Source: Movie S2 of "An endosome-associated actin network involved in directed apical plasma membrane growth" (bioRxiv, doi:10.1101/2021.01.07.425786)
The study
The authors film terminal cells of the tracheal (respiratory) system in living Drosophila embryos. Each cell elongates while its apical membrane grows inwards as a subcellular tube. They ask what late endosomes do in tube growth.

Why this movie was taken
It belongs to an experiment meant to redirect vesicles carrying Rab7. GrabFP-B Int, a membrane-anchored nanobody that binds GFP/YFP and is tagged with mCherry, is expressed in tracheal cells with btl-gal4, together with CD4::mIFP (plasma membrane and late endosomes). Rab7 is YFP-tagged at its own gene, so other tissues are also labelled. Genotype is not printed in the frames seen; the text suggests Rab7::YFP homozygotes. After a title card, the last frame has four panels, left to right: merge, red, cyan, yellow; by inference GrabFP-B Int, CD4::mIFP and Rab7::YFP. Whether other clips or controls are included is unsure. The clock is in minutes (last frame 32.37 min); frame interval not stated. Scale bar 5 µm.

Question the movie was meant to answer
Where are the three markers in the cell over time, relative to each other, and what happens to the cell and its tube?

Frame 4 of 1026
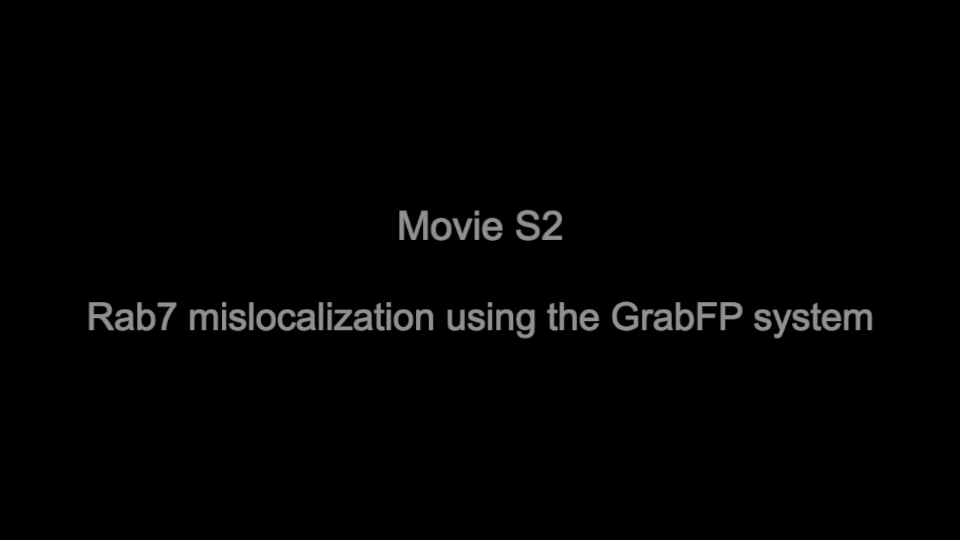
A tracheal terminal cell builds a gas-carrying tube inside itself. In earlier work on Drosophila embryos, FGF (Branchless) from target tissue activates the receptor Breathless, and the cell extends a filopodia-bearing tip. Behind that tip the apical membrane grows inwards from the junction with the neighbouring branch cell, supported by actin and microtubules. Both the outer, basal membrane and the tube membrane must expand, so membrane has to be delivered to two surfaces. Late endosomes are a candidate sorting station: Rab7, a small GTPase attached to their cytosolic face, recruits effectors that control fusion and motor-driven transport.

The experiment tests this by giving Rab7 a competing anchor. The nanobody of GrabFP-B Int should face the cytosol, where it can bind Rab7::YFP, and the "B" version is designed to favour basolateral membrane. Binding could pull Rab7 vesicles to the basal surface, strip Rab7 from them, or instead drag the anchor onto endosomes. CD4::mIFP will help separate these outcomes by marking both plasma membrane and late endosomes.

No cell is visible yet. The title card announces Rab7 mislocalization, which states the authors' interpretation; the starting state of cell, tube and endosomes remains unknown.

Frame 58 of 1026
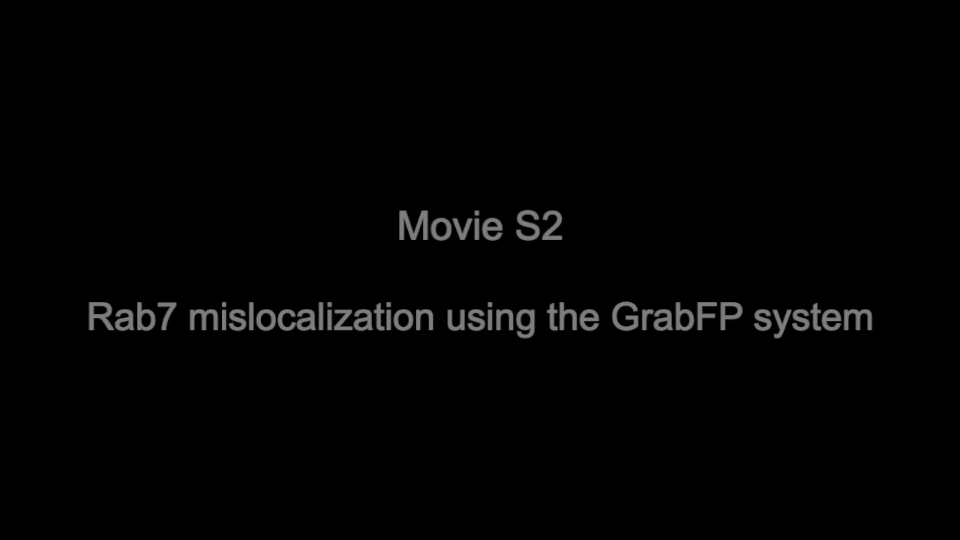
The terminal cell has not appeared yet: the title card is still up and now fading, so this interval says nothing about the cell, its tube or its endosomes, and no biological time can be read from it.

When the cell does appear, the first timepoint will need care. The btl-gal4 driver switches on in tracheal cells well before terminal cells elongate, so the nanobody has probably been meeting Rab7::YFP for some time before recording starts. Any redistribution of Rab7 may therefore already be established at the outset, and the movie would show how the cell behaves with it, not the moment of capture. Rab7::YFP in neighbouring tissues, which lack the nanobody, could offer a rough internal comparison, though those are different cell types and no substitute for a control terminal cell.

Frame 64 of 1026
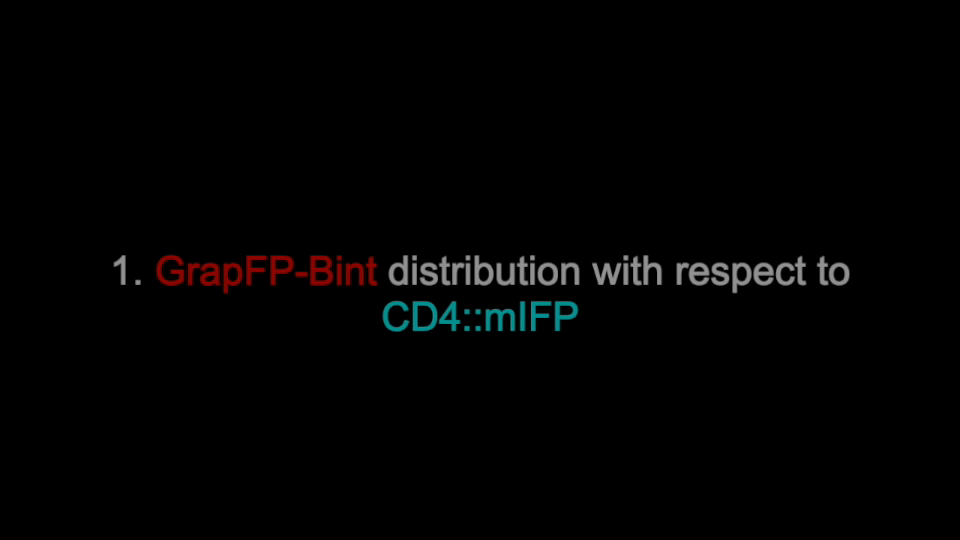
No cell is visible yet, but a new card announces a first section on how GrabFP-B Int (spelled "GrapFP-Bint") is distributed relative to CD4::mIFP. It does not mention Rab7::YFP, so this clip probably shows the anchor without its target, though the genotype is not stated. If so, my earlier expectation that the nanobody would already have met Rab7::YFP when the first cell appears may not apply to this clip.

That baseline matters because the anchor is itself a membrane protein. In other Drosophila epithelia its Nrv1-derived scaffold, from a sodium-pump subunit, favours basolateral membrane. The cell must still make it in the ER, export it through the Golgi and eventually recycle or degrade it through endosomes. Some anchor could therefore overlap CD4-marked endosomes without any Rab7 capture; only a shift beyond this baseline would argue for capture.

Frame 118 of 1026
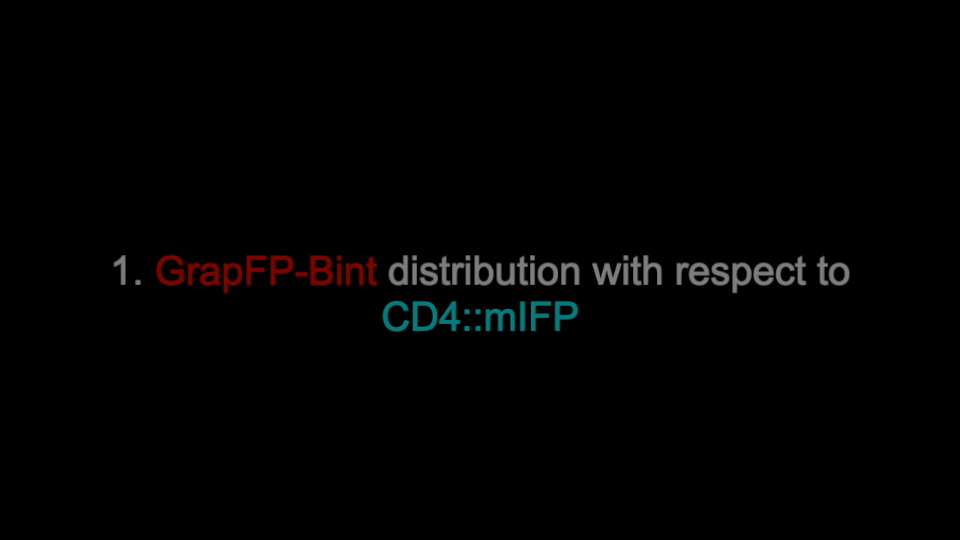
The terminal cell still has not appeared: the card for the first section only comes up and fades, so nothing can yet be said about where the cell places the anchor, and no biological time has passed.

The comparison it announces depends on the cell's unusual geometry. A terminal cell keeps its apical membrane as a narrow tube inside a thin sleeve of cytoplasm, so basal and apical membranes probably lie within a micron or two of each other along much of the branch. CD4::mIFP should outline the cell and label its late endosomes. If the anchor is sorted basally as designed, it should follow the outline and filopodia but be weak along the tube. If it also fills CD4-positive puncta, the cell is probably passing it through endosomes.

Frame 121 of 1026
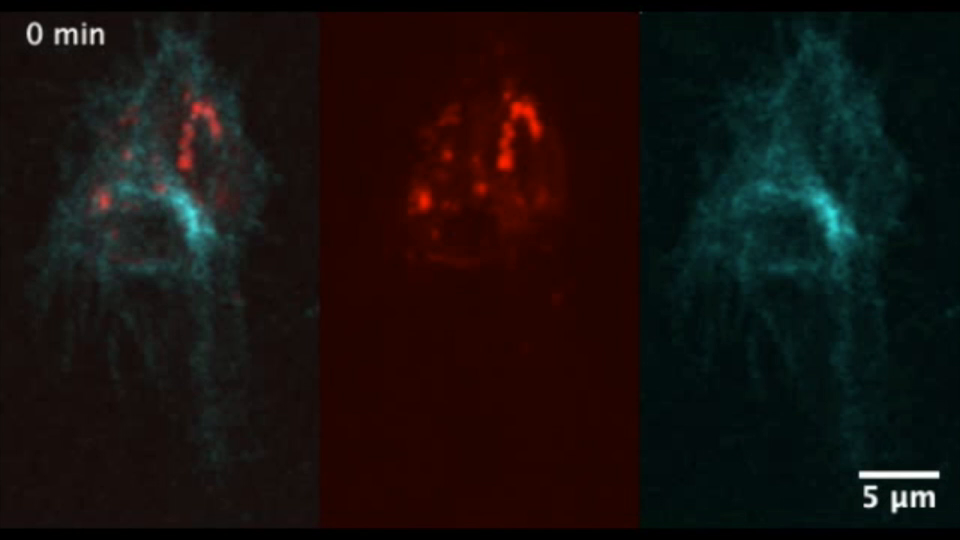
The terminal cell, seen at 0 min, keeps GrabFP-B Int inside instead of spreading it over the basal surface. CD4::mIFP traces the outline, fine filopodia and a process extending roughly 12 µm, so the front is already protrusive. The anchor is barely detectable there and sits mainly in puncta and a beaded, hook-shaped row.

The outline probably holds more than one cell: a dorsal branch ends in a terminal cell beside a fusion cell, with stalk cells behind (PMC5117212), and btl-gal4 drives all of them. The hook lies in the half with the fainter CD4, so it may not belong to the terminal cell.

Internal anchor does not fit my simple expectation of an anchor following the outline. The puncta may be Golgi or endosomes; because mCherry resists acid and degradation, some could be old protein in lysosomes. The bright CD4 arc carries little anchor and may be tube membrane starting from the junction with the branch.

No Rab7::YFP panel is shown, so these puncta cannot be read as Rab7 capture.

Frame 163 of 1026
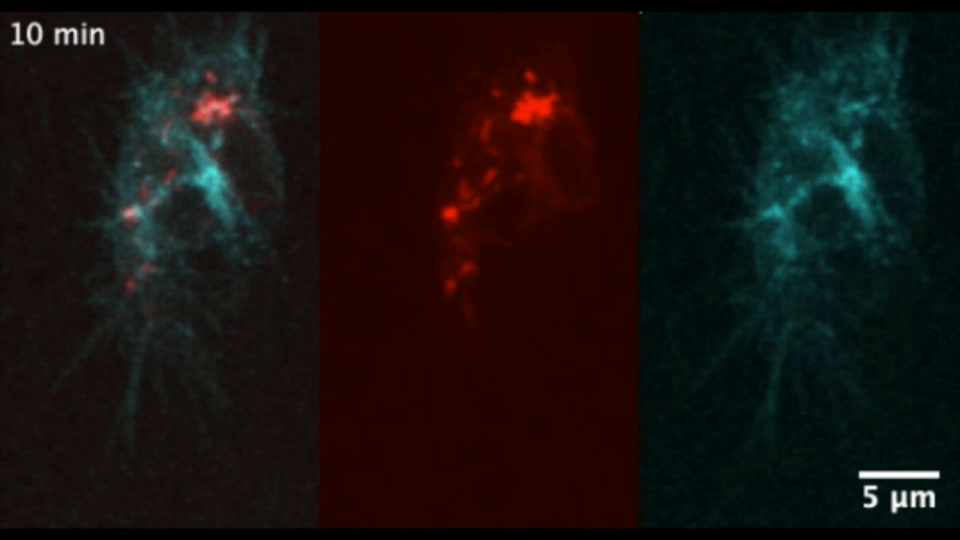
The tip cells are moving GrabFP-B Int through mobile internal compartments. The hook breaks into a loose ring of puncta by 2 min, then two groups, then one compact cluster by 10 min. Such rapid rearrangement argues against a static membrane structure. It better fits endosomes or lysosomes gathered by microtubule motors, though mobile Golgi elements remain possible.

The cluster is probably not in the terminal cell: by 10 min a CD4 line, likely a cell contact, runs from the bright band between two dark ovals, and the cluster lies on the side away from the filopodial front, probably in the fusion cell. A faint anchor outline there may be ER and nuclear envelope.

The terminal cell has its own smaller anchor puncta along the flank toward the filopodia, and at least one coincides with a CD4-positive spot. Most CD4 puncta and the band still lack strong anchor, so overlap is partial, probably reflecting anchor passing through some late endosomes.

The leading process has gone, replaced by a filopodial fan from the other flank, without clear net advance. A short CD4 arm now leaves the band on that side; CD4 alone does not establish that it is tube.

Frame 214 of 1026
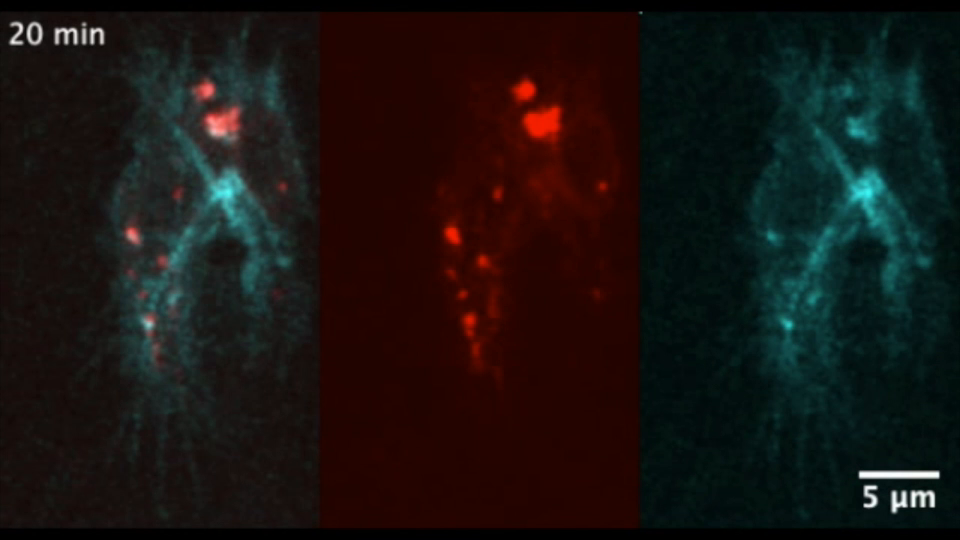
The terminal cell is probably lengthening its subcellular tube, and the CD4 band now looks more like tube membrane than it did before. From 14 min an arm runs from the bright node toward the filopodia, growing from roughly 5–6 to 8–9 µm. By 20 min it has paired edges, as expected for the walls of a lumen, and CD4-rich cytoplasm fills the front behind the fluctuating filopodia. The second arm is probably the branch stalk, since control terminal cells in the same study show a node with one arm in the terminal cell and another leading away from it. The straight CD4 line between the dark ovals is then the contact between the terminal cell and its fusion-cell partner.

The large anchor cluster lies on the fusion-cell side of that contact. It spreads at 12 min, recompacts, then lies as two bodies at 20 min, one now clearly CD4-positive, which favours late endosomes or lysosomes over Golgi. In the terminal cell itself, several flank puncta also carry CD4 and lie along the growing arm, perhaps on microtubules beside the tube. The anchor stays weak on both arms.

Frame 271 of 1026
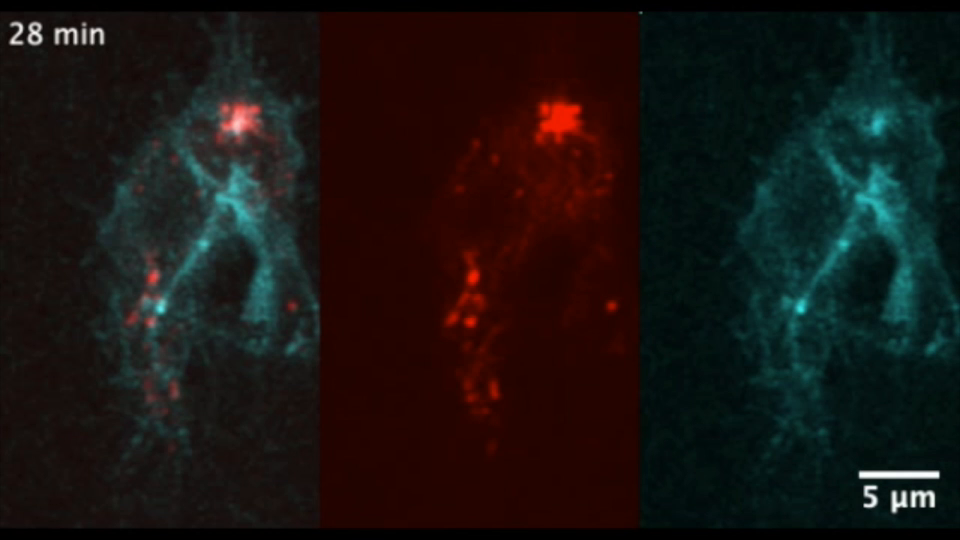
Anchor-carrying compartments stay in two pools that probably belong to two cells: one gathered across the contact line, in the likely fusion cell, and one reaching into the terminal cell's growing front. The two large bodies of the first pool join into one cluster by 22 min. By 28 min it is a rosette of small units with CD4 strongest in the middle, so it is probably many tethered late endosomes or lysosomes rather than one fused organelle.

At the terminal cell's front, the broad fan narrows into a slender process, and anchor puncta now lie about 4 µm farther along it, probably carried by microtubule motors. Many of these lack CD4. The two brightest CD4 beads on the leading arm carry little anchor; one sits near the arm's end, where control terminal cells also keep CD4-positive late endosomes (PMC7429744).

The leading arm thins and straightens without clear lengthening. This could be a tube under tension or a change of focal plane. The second arm, probably the stalk, becomes broader and more continuous. Both arms still exclude most anchor. The clock then holds at 28 min, so no further biology is shown.

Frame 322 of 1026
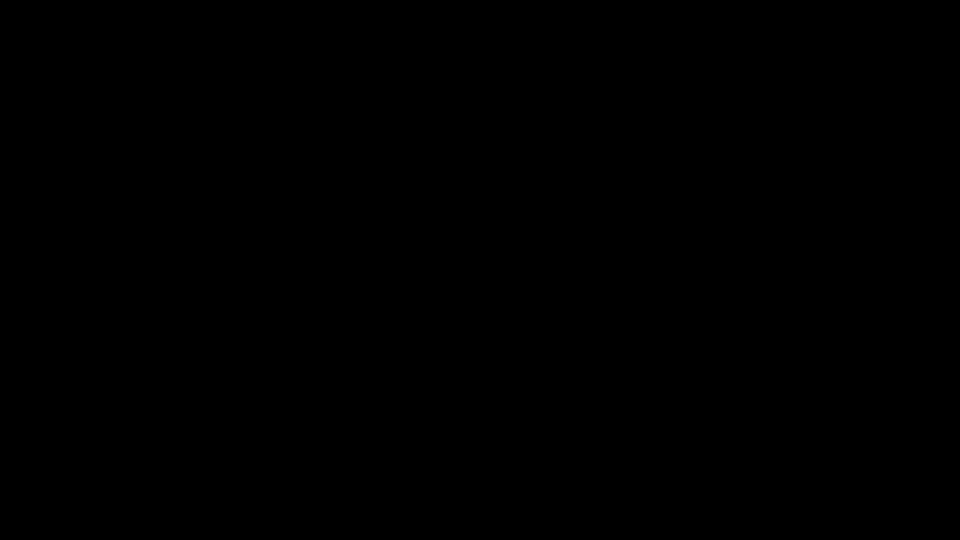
The cell is out of view: the first clip has ended and the screen is black, so no biological time passes here and nothing more can be learned about the fate of its tube or endosomes.

The clip leaves a baseline, if Rab7::YFP was indeed absent. Both tip cells kept most GrabFP-B Int in internal compartments, many probably endosomal, and the probable fusion cell already gathered its share into a large cluster. Clustering or overlap with CD4::mIFP alone would therefore be weak evidence of Rab7 capture in a later clip, especially outside the terminal cell.

The baseline also changes what capture might do. Anchor on an endosome's outer membrane could hold Rab7 where it already sits, or tether neighbouring endosomes by binding Rab7 across the gap. Anchor sorted into internal vesicles would be hidden from Rab7. Strong redirection to the basal surface would need more surface anchor than these cells showed.

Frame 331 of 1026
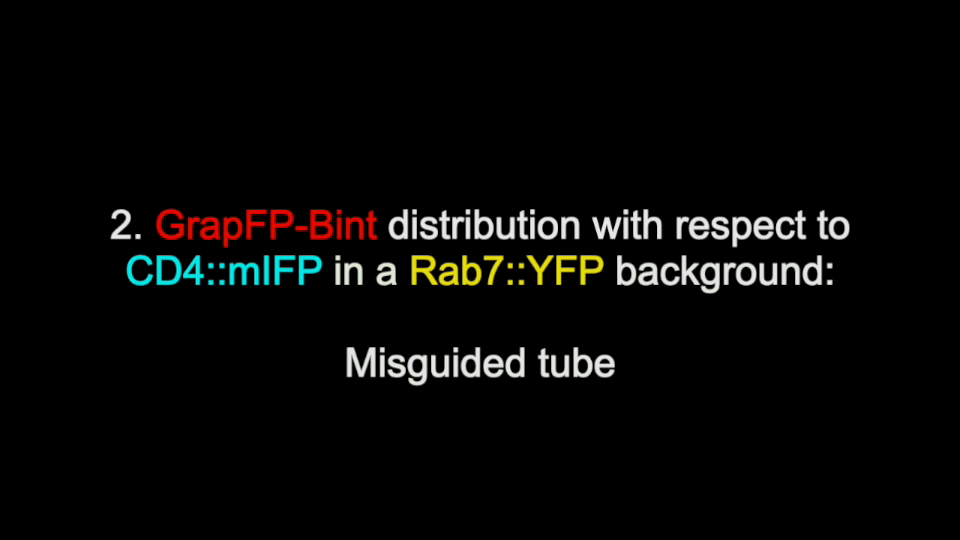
The terminal cell is still out of view, so no biological time passes here. The second card names Rab7::YFP as the background, which supports my reading that the first clip showed the anchor without its target. My earlier expectation that nanobody and Rab7 have already met by the first timepoint therefore applies again.

"Misguided tube" is the authors' reading, and it separates two processes: a cell may still make tube membrane yet fail to steer it. In earlier work, dorsal-branch terminal cells extend ventrally while their fusion-cell partners reach dorsally for the opposite branch (PMC5117212), and actin and microtubules help extend and guide the tube (PMC7661041). Anchored Rab7 could disturb this by misplacing late endosomes, and with them membrane or cytoskeletal regulators, or by reducing Rab7 function generally. Misguidance should appear as a CD4-marked tube that runs dorsally, bends back or loops in the cell body. A second arm alone would not suffice, because the baseline's second arm was probably the branch stalk.

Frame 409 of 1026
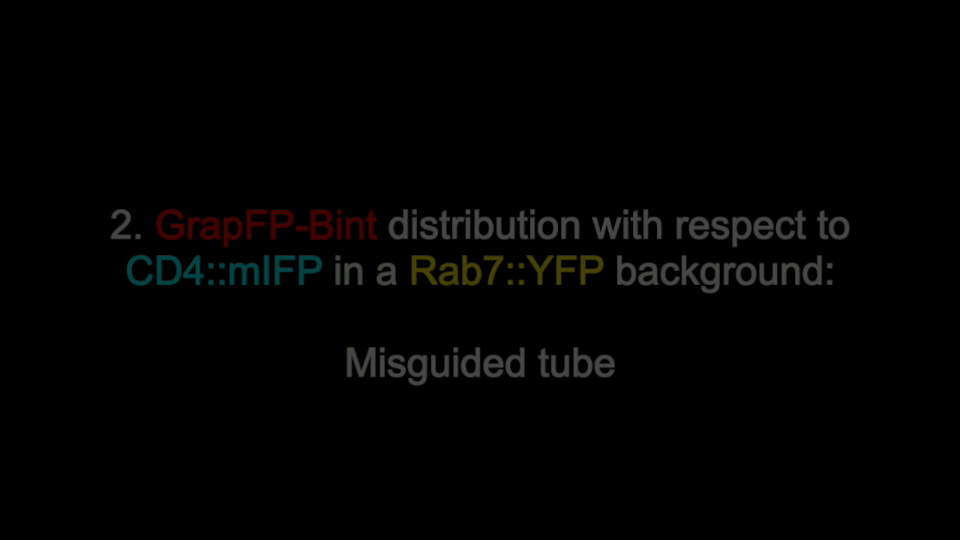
The terminal cell has still not appeared: the second card only holds and fades, so nothing here tests whether its tube is misguided, and no biological time passes.

One point about Rab7 will matter when the cell returns. Rab7 normally cycles: GDI extracts its inactive form from membranes, and activation returns it to endosomes. A nanobody-held pool could stay on a membrane whatever its nucleotide state, so Rab7::YFP at the anchor would show where the protein is, not that it is active or that a whole endosome came with it. Rab7::YFP matching the anchor without CD4::mIFP would favour capture of the protein alone. All three together in puncta would fit endosomes carrying the anchor, but would not by themselves prove that the endosomes had been moved.

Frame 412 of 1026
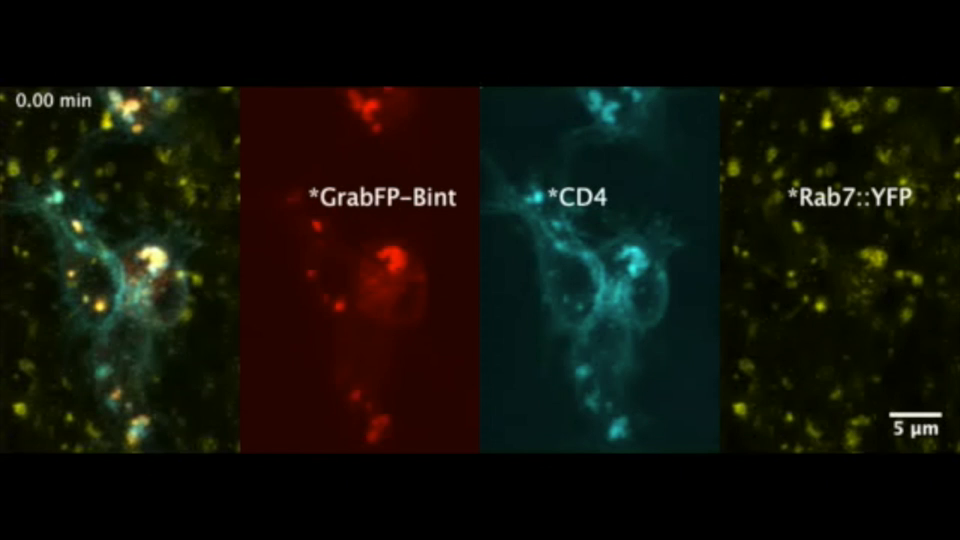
The tracheal cells now bring Rab7::YFP, GrabFP-B Int and CD4::mIFP together on the same compartments. In a horseshoe-shaped cluster all three coincide at 0 min, whereas the baseline clip began with anchor and CD4 largely apart. This fits anchor-bearing late endosomes tethered through Rab7, though one branch per clip and the earlier clustering keep that tentative. The cluster lies within the rounded cell beside the elongating one, probably the fusion cell. Faint anchor follows that cell's CD4 rim, but Rab7::YFP does not clearly join it, so redirection to the surface is not evident.

The terminal cell has separate puncta along the flank leading to its filopodial process. They carry anchor and Rab7::YFP with little CD4, so capture may also occur on other membranes. The CD4-bright spot near the tip, which the authors mark, carries much less anchor than these puncta.

The process and the CD4 band curving into it already point toward another group of tracheal cells, probably the opposite branch across the dorsal midline. Terminal cells normally extend ventrally, so this direction itself suggests misguidance, although how it arose was not recorded.

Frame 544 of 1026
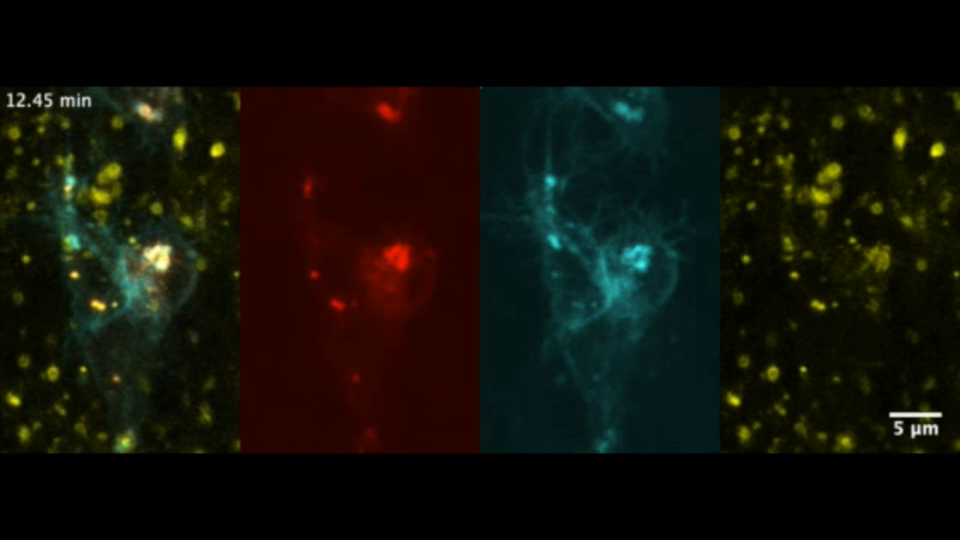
The terminal cell keeps protruding dorsally and turns its front, while its neighbour keeps the largest endosome pool together. In that neighbour, probably the fusion cell, the horseshoe becomes a compact mass by 5 min and a lumpy rosette by 12 min, with anchor, CD4::mIFP and Rab7::YFP still together. This fits many separate late endosomes tethered to each other, perhaps through nanobody and Rab7, though the baseline cluster also remodelled this way, so capture has no distinctive signature yet.

Endosome transport in the terminal cell is not blocked: anchor puncta reach the front by 2.5–5 min, beside the CD4-bright spot that earlier had little anchor, and one is still there at 12 min. They were probably carried on microtubules. Other flank puncta, rich in anchor and Rab7::YFP, stay behind, while a second CD4 spot at the front lacks much anchor.

The front swings toward a new long filopodium pointing at the opposite branch. The CD4 band still runs toward it but blurs by 12 min. It has no clear bend or loop; what looks abnormal is its dorsal heading.

